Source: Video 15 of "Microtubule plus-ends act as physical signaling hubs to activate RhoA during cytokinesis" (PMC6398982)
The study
The authors use live TIRF microscopy, which shows only a thin layer near the bottom surface of the cell, to follow microtubules and cytokinesis regulators in dividing Drosophila S2 cells flattened on concanavalin A-coated glass. They test how microtubules relate to activation of the small GTPase RhoA at the cortex, and what mitotic kinases contribute.

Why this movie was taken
It is a drug wash-in test of Aurora B kinase (ABK). A dividing cell expresses Tag-RFP-T-α-tubulin (microtubules, red in the merge) and EGFP-Rhotekin (a reporter for active, GTP-bound RhoA, green). The ABK inhibitor Binucleine 2 (40 µM in the methods) is added during imaging, between 03:55 and 05:08 on the clock; a label marks its presence. Layout: microtubules top left, EGFP-Rhotekin top right, merge bottom left, clock (min:s) bottom right. The clock runs from 00:00 to 12:13; frames are 5 s apart after anaphase onset. Scale bar 5 µm.

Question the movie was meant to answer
Does inhibiting ABK during division affect the active-RhoA signal, and if so where and how fast?

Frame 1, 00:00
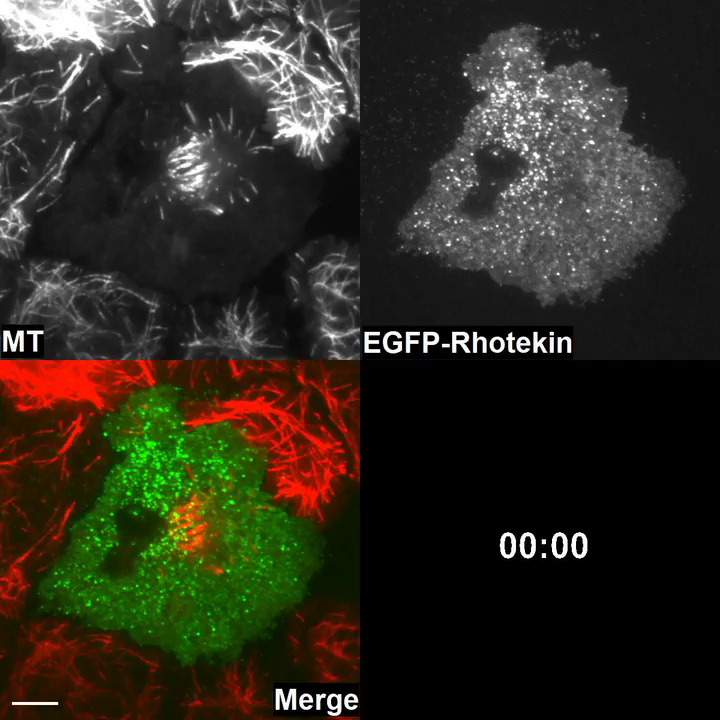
A flattened Drosophila S2 cell is at about the metaphase–anaphase transition, and its cortex has not yet committed to a division plane. The tubulin label shows a compact spindle of parallel bundles with short astral microtubules around it, and few microtubules reach the cortex near the glass. The neighbours, probably in interphase, hold dense, long arrays.

EGFP-Rhotekin binds GTP-loaded RhoA, so diffuse local enrichment reports active RhoA, over a background of unbound probe. Here the diffuse signal is nearly even over the basal cortex, with no equatorial band. Bright puncta also dot the cortex, denser on one side; they may be vesicles or aggregates rather than signalling sites. The empty patch beside the spindle is probably membrane lifted out of the TIRF field rather than a RhoA-free zone.

From other work, after anaphase onset the centralspindlin complex and the RhoGEF Pebble (Ect2) activate RhoA, which drives formin-based actin assembly and myosin II contraction. In S2 cells, astral microtubule plus ends carry centralspindlin to the cortex and recruit Pebble there; assembling these signalling tips needs Aurora B, while recruiting Pebble needs Polo kinase [PMC6784142].

Binucleine 2, added between 03:55 and 05:08, asks whether RhoA, once activated, still needs Aurora B. If it does, Rhotekin enrichment should fall soon after wash-in; if not, it should persist.

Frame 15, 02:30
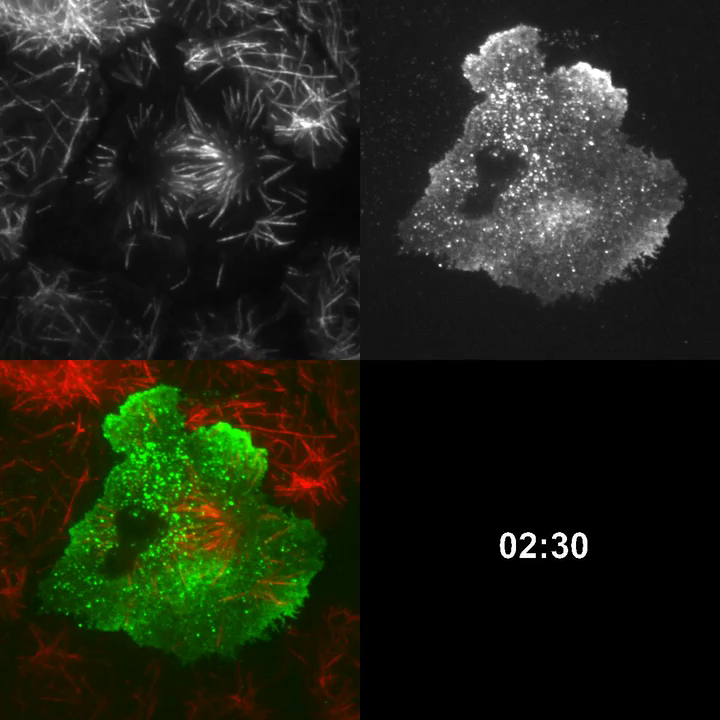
The cell has entered anaphase and is beginning to activate RhoA at its cortex, before any drug is present. The spindle has opened into two asters with midzone bundles between them, and astral microtubules now fan out toward the cell margin. Tubulin also dims in the neighbours late on, so that is not spindle disassembly.

From about 01:30, Rhotekin builds a diffuse patch of active RhoA on the basal cortex near the equator, beside the midzone, and brightens along the upper lobes and later the side margin, while the cortex over the nearer aster loses signal. RhoA activation is therefore not yet confined to one band. Centralspindlin and Pebble delivered on microtubule tips could explain this, but neither is labelled; at the margins, membrane ruffling may add signal. No furrow has formed.

The bright puncta were there before anaphase and hardly change as the patch grows, so they are probably a separate probe pool, such as vesicles or aggregates, rather than the cytokinetic RhoA signal. The diffuse patch is the baseline to watch after wash-in.

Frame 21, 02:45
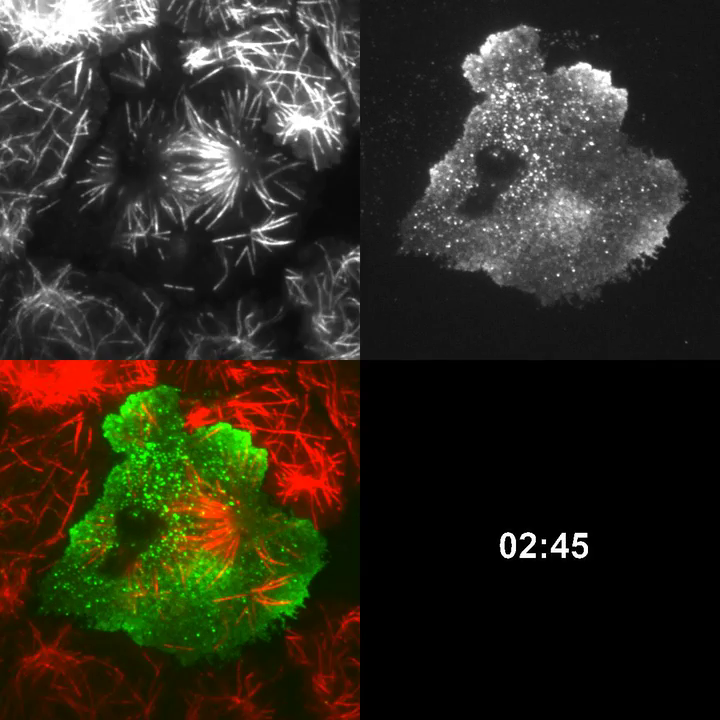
The dividing cell keeps its early anaphase RhoA pattern at the equator and begins to activate RhoA at the side margin. Over 15 s the diffuse Rhotekin patch stays on the basal cortex beside the midzone and the upper lobes stay enriched, while the side margin brightens by roughly a quarter above background. No furrow forms. A patch that keeps its place while cytosolic probe can exchange probably reflects ongoing GEF activity outpacing GTP hydrolysis on RhoA, though one reporter cannot show that turnover.

The microtubules appear denser by 02:45, but tubulin brightens abruptly in the interphase neighbours too, so this is an illumination or focus change rather than a burst of polymerization. It also supports reading the earlier dimming as optical. The arrangement itself is informative: midzone bundles still span the two asters, and a separate cluster of microtubules fans out just inside the side margin, with a longer branch reaching back toward the equator. The rise in Rhotekin is at the margin this cluster faces, which fits delivery of GEF activity by microtubule tips; their cargo is unlabelled.

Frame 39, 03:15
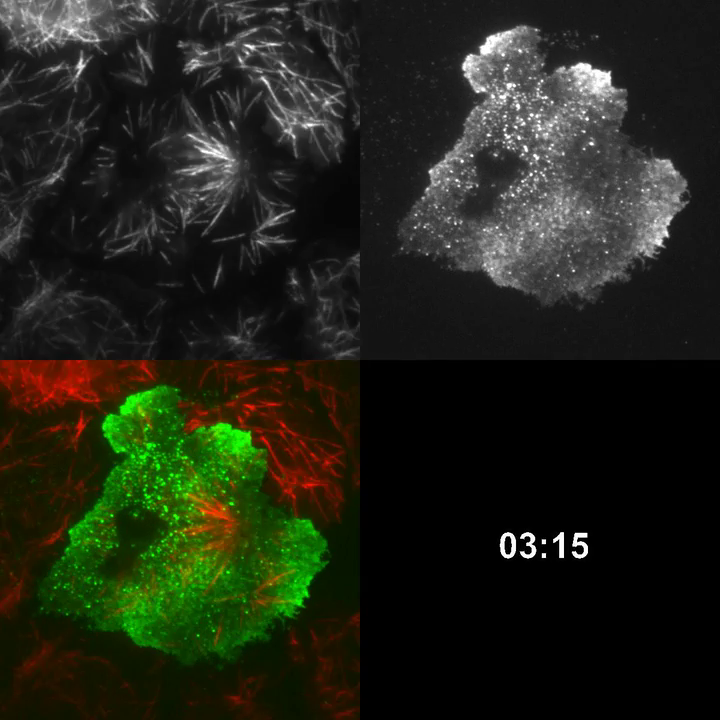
The cell is widening its zones of active RhoA, still before any drug, and the strongest gain is at the side margin. Rhotekin there climbs steadily and its excess over background nearly doubles between 02:45 and 03:15, next to the cluster of microtubules that fans toward that margin. In the equatorial region, the compact patch beside the midzone weakens a little while signal rises at the lower margin and at the upper edge of the midzone, so the equatorial field becomes broader and less peaked. The cortex over the nearer aster stays dim, so RhoA activity is patterned but not yet a narrow band. The unchanged outline shows no furrow ingression.

Astral microtubules from the other aster now fan more fully toward the lower cortex, where Rhotekin has risen. Two margins gaining active RhoA where microtubule clusters approach them fits tip-delivered GEF activation, but diffusion of active RhoA or its activators could also spread the zone. Tubulin dims at 03:15 in the neighbours too, so this is not depolymerization.

The pre-drug baseline is still moving, which will make small early changes after wash-in hard to interpret.

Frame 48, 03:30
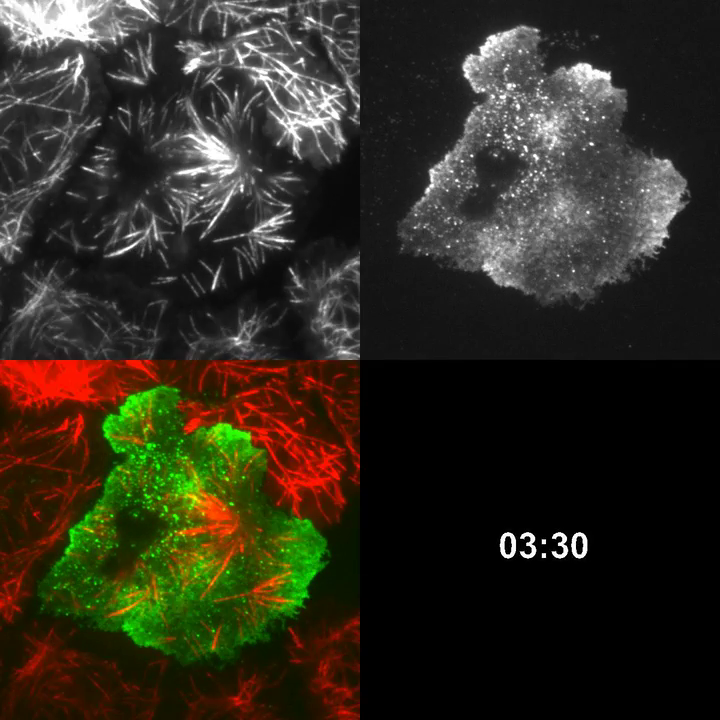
The cell now has several zones of active RhoA, at the side margin, the lower margin and on both sides of the midzone, still before any drug and without furrowing. The side margin keeps brightening and is among the strongest, next to the microtubule cluster that fans into it. On the basal cortex, a diffuse Rhotekin focus that had begun to rise at the upper edge of the midzone by about 03:10 is distinct by 03:20 and holds through 03:30. A second diffuse enrichment persists on the opposite flank of the midzone, so RhoA activity lies on both sides of the spindle between the asters, but the stretch directly between them is still little above the surrounding cortex.

The new focus sits where equator-directed microtubules from the nearer aster end, and some overlap it. That fits local GEF activation near microtubule tips, perhaps reinforced by positive feedback on RhoA, but neither regulator is visible. Tubulin brightens in the neighbours too, while Rhotekin does not rise cell-wide, so the foci are probably real RhoA activation. The empty patch is dark for tubulin too, and the other aster's microtubules surround it, which supports lifted membrane there.

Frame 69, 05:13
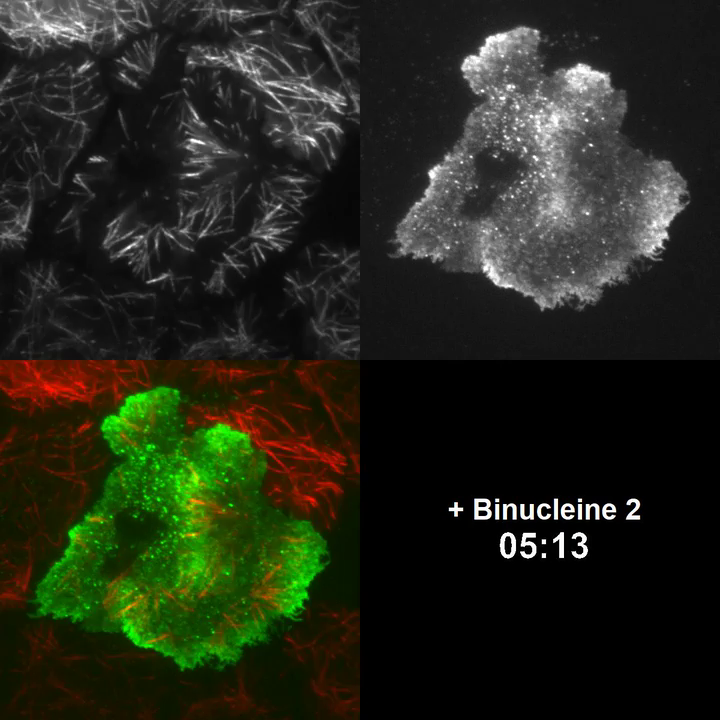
The cell has joined its separate RhoA foci into an equatorial band, and the band is present in the first frames labelled with Binucleine 2, from 05:08. Through 03:55 the Rhotekin focus at the upper midzone strengthened and the side margin rose to its highest level, about 03:45. By 05:08–05:13 the gap in the middle has filled in, so enrichment runs down the basal cortex between the asters, with the nearer aster's equator-directed microtubules ending along it. The cortex over that aster stays dark. This fits GEF activation near microtubule tips, with GTP hydrolysis probably clearing RhoA toward the pole. The margins and lobes remain enriched, the lower rim has newly brightened, and no furrow has formed.

The band does not show that RhoA is independent of Aurora B. Nothing was recorded between 03:55 and 05:08, so much of it may have formed before the drug arrived, and inhibition may only just be starting.

At 05:08, with neighbours about as bright as at 03:55, the nearer aster still sends a fan toward the equator and the clusters along the margins look fuller, so the array has shifted outward without collapsing. The dimming at 05:13 is shared by the neighbours and is not depolymerization.

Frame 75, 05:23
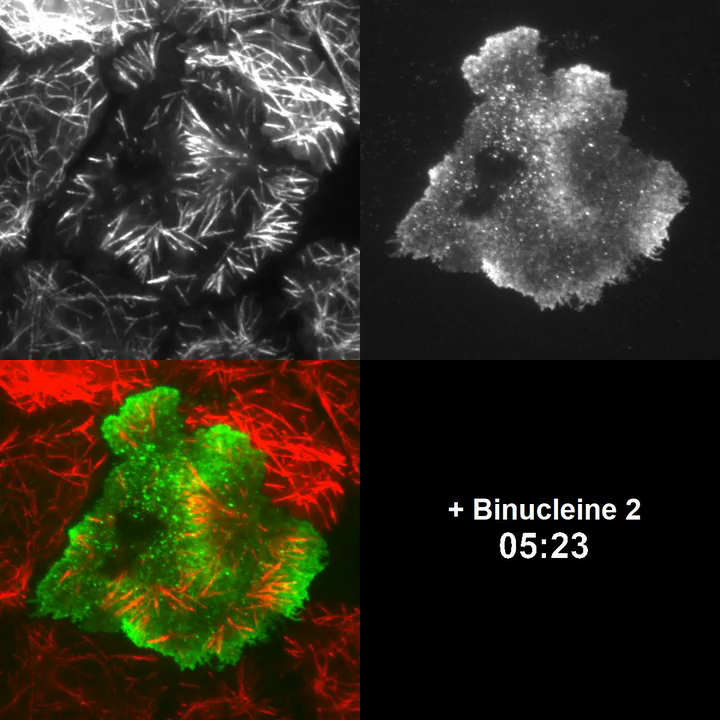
The cell holds its active-RhoA pattern in the first seconds under Binucleine 2, at least 15 s after the drug was added. The diffuse Rhotekin band still runs from the upper midzone down the basal cortex between the asters. Between 05:13 and 05:23 it slips by only a few per cent, no more than it varies from one frame to the next, and the side margin slips at least as much while the upper lobes hold. There is therefore no selective loss at the equator.

The equator-directed microtubules still end along the band, so the proposed tracks for delivering centralspindlin and Pebble are in place. An effect of the drug this early would in any case be surprising: Binucleine 2 must enter the cell, phosphatases must remove the phosphates Aurora B has placed, and existing RhoA-GTP must be hydrolysed. No furrow has formed.

Tubulin brightens in the neighbours as well, so the stronger microtubule signal is not evidence of polymerization.

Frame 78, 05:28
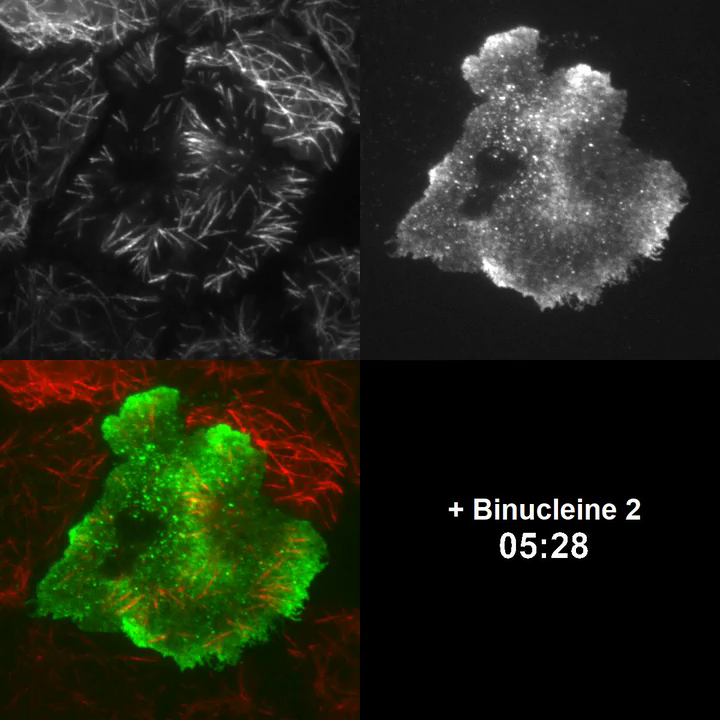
The cell is still holding active RhoA in its equatorial band, at least 20 s after Binucleine 2 was added. Diffuse Rhotekin still runs from the upper midzone down the basal cortex between the asters, with no change beyond its usual fluctuation since 05:23. The lobes and side margin also stay enriched, and no furrow has formed.

Persistence this early does not show that RhoA is independent of Aurora B, because a lag is expected while the drug takes hold. Pebble already at the cortex could probably sustain RhoA meanwhile.

The asters keep their arrangement, with the nearer one's microtubules still ending along the band. Tubulin dims in the neighbours too, so this is not drug-induced depolymerization.

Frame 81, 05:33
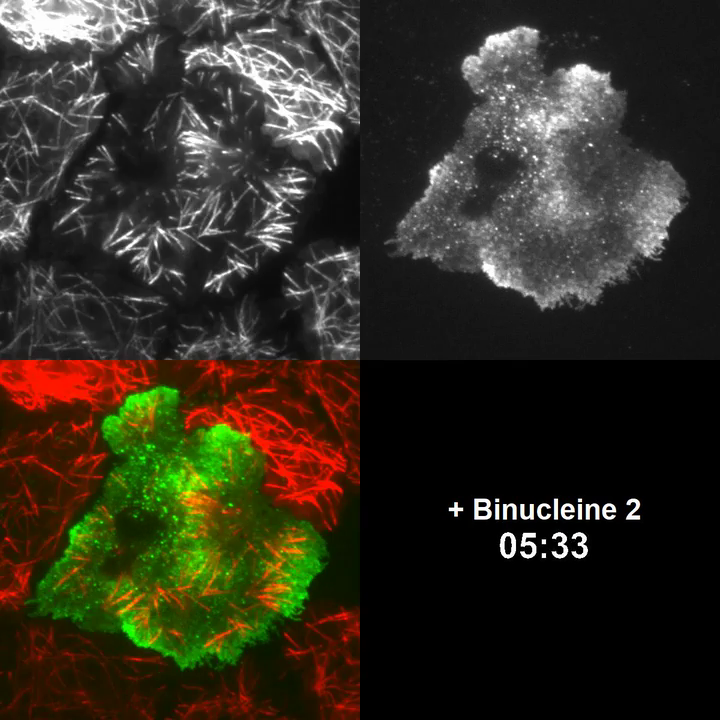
The cell keeps RhoA active along its equator and at its margins at least 25 s after Binucleine 2 was added. The diffuse Rhotekin band is still strongest at the upper midzone and continues down the basal cortex between the asters. The lower margin and lobes are unchanged and the side margin is slightly brighter, all within the variation seen from frame to frame, so neither the equator nor the periphery shows a response to the drug yet. No furrow has formed.

The nearer aster's microtubules still reach the upper band and overlap its edge, so the proposed delivery route remains in place. Pebble already at the cortex, or Aurora B activity not yet fully blocked, could be sustaining RhoA; neither is visible here. Tubulin brightens strongly in the undividing neighbours too, so the sharper microtubules are not evidence of drug-induced polymerization.

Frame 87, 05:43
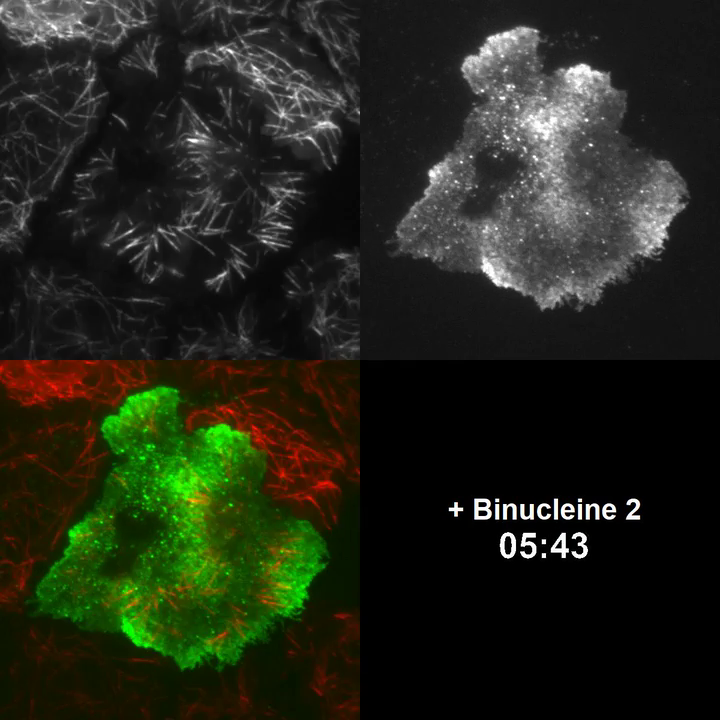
The cell still maintains its equatorial RhoA zone at least 35 s after Binucleine 2 was added. Rhotekin stays strongest at the upper midzone and continues down the basal cortex between the asters, while the cortex over the nearer aster remains dark, so the equator-to-pole contrast survives. The side margin and lobes hold within their usual fluctuation, and the average signal over the cell does not change. No furrow has formed.

Persistence could mean that Pebble and centralspindlin already in place keep loading RhoA with GTP, or that the drug has not yet fully blocked Aurora B; the frames cannot separate these.

The nearer aster's microtubules still fan into the upper band. Tubulin drops sharply at 05:43 in the neighbours as well, so this is not drug-induced depolymerization.

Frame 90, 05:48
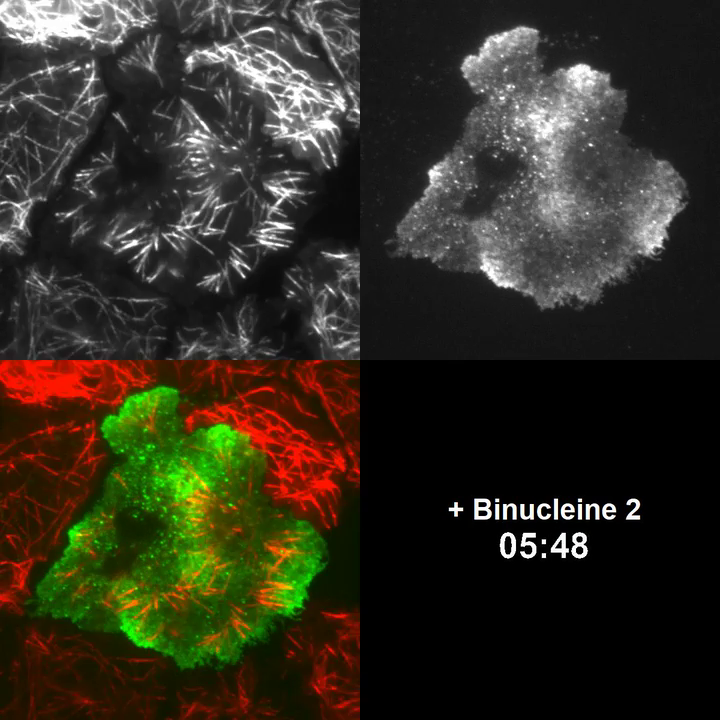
The cell still holds its equatorial RhoA zone at least 40 s after Binucleine 2 was added, with no clear change over these 5 s. Rhotekin runs from the upper midzone down the basal cortex between the asters, the margins and lobes stay enriched, and the cortex over the nearer aster stays dark. The small differences between the two frames are within ordinary fluctuation, so RhoA is neither being lost nor clearly gained, and no furrow has formed.

The same peripheral microtubule clusters and equator-directed fan are present in both frames, so the astral layout has survived early drug exposure. Any later loss of RhoA could then reflect failed signalling along intact microtubules, probably through Pebble and centralspindlin, rather than loss of the tracks. Tubulin brightens strongly in the neighbours as well, so the sharper microtubules do not indicate new polymerization.

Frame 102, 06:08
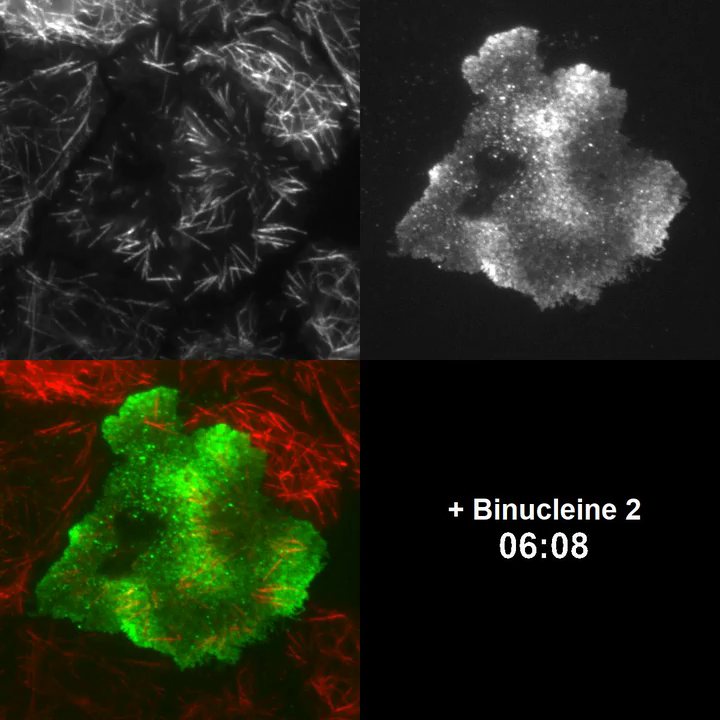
The cell is sharpening its active-RhoA pattern rather than losing it, at least 60 s after Binucleine 2 was added. From about 05:58, Rhotekin strengthens at the upper midzone and continues down between the asters, while the cortex over the nearer aster and the lower cortex become relatively dim. Because some regions rise as others fall, this is not just a brightness shift. RhoA is probably still being loaded with GTP in the band and hydrolysed outside it.

Activation is not purely equatorial. A patch inside the lower margin of the other aster grows by 06:03–06:08 where that aster's microtubules cluster, and the side-margin zone also overlies microtubule ends. That supports local GEF activation near tips, although Pebble is unlabelled.

Either Aurora B is not yet fully blocked, or regulators already recruited can sustain RhoA, perhaps with help from Polo kinase. No furrow has formed. Tubulin's drop at 06:08 is shared by the neighbours, so it is not depolymerization.

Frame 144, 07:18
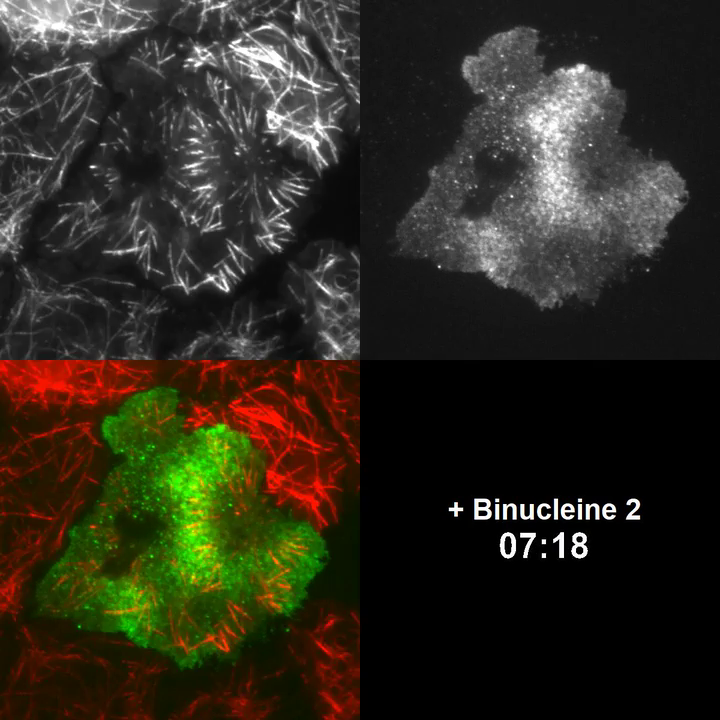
The cell has strengthened its equatorial RhoA zone while activity at the periphery declines, at least 130 s after Binucleine 2 was added. Rhotekin fills in down the basal cortex between the asters and by 07:18 forms a nearly continuous band. Over the same interval, the upper-left lobe and the rim beyond the other aster dim steadily, and the side margin follows from about 06:40. Its spiky fringe also thins and the margin draws in slightly, so loss of ruffles may add to the drop. Bleaching cannot explain opposite changes in one cell, so RhoA activity is being redistributed. The lower-margin patch has weakened only slightly since 06:08, and microtubules still reach it.

The nearer aster's short microtubules end in a comb along the band, so equatorial contacts with the cortex persist. Overlapping microtubules from both asters could sustain Pebble there better than single-aster contacts at the margin. Peripheral activation may be more sensitive to Aurora B loss. Yet in an untreated companion cell of this study a marginal patch also faded while its equatorial band formed, and polar microtubule tips normally lose their signalling proteins in late anaphase [PMC6784142]. The redistribution alone therefore does not show a drug effect. No furrow has formed.

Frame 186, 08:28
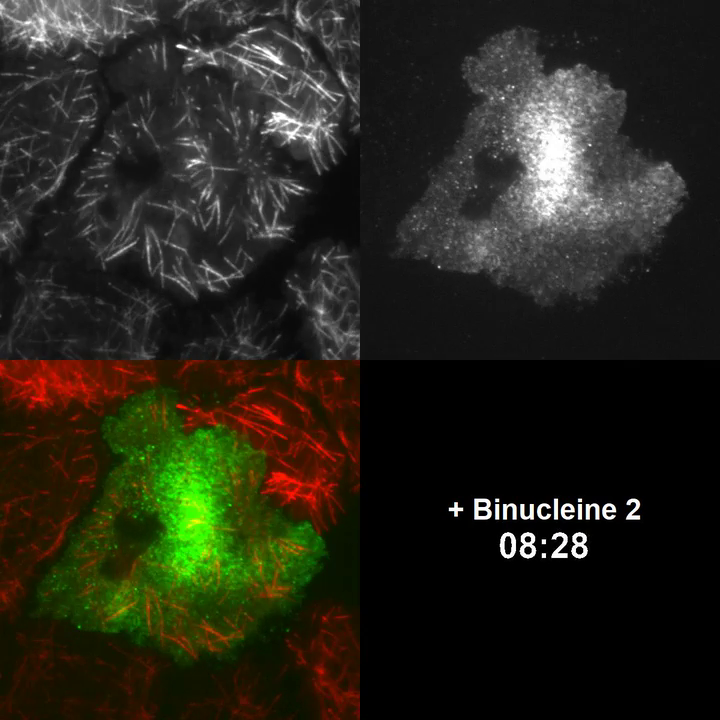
The cell is still building active RhoA at its equator at least 200 s after Binucleine 2 was added, while the periphery keeps losing it. The Rhotekin peak moves from the upper midzone to the cortex directly between the asters by about 07:45, and the zone then widens from about 4 to 7 µm by 08:28. Its centre reaches the top of the display range from about 07:55, so any further rise there cannot be judged. The side margin declines steadily, and the lower-margin patch fades last, mostly after 07:40. Part of that peripheral loss could be the growing band drawing probe from a limited pool.

Microtubules still reach the faded lower patch and the side margin, so contact alone no longer sustains RhoA there. In a companion cell of this study, MKLP1, the centralspindlin motor, left the marginal microtubule tips within about two and a half minutes of Binucleine 2 but stayed at the midzone, so tips that arrive here without their cargo are a likely cause. Normal patterning remains possible.

The nearer aster's comb along the band thins by about 08:03, leaving a few microtubules crossing the peak, which weakens my idea that dense equatorial contacts sustain the band. Centralspindlin and Pebble already concentrated there, with RhoA positive feedback, could suffice. No furrow has formed.

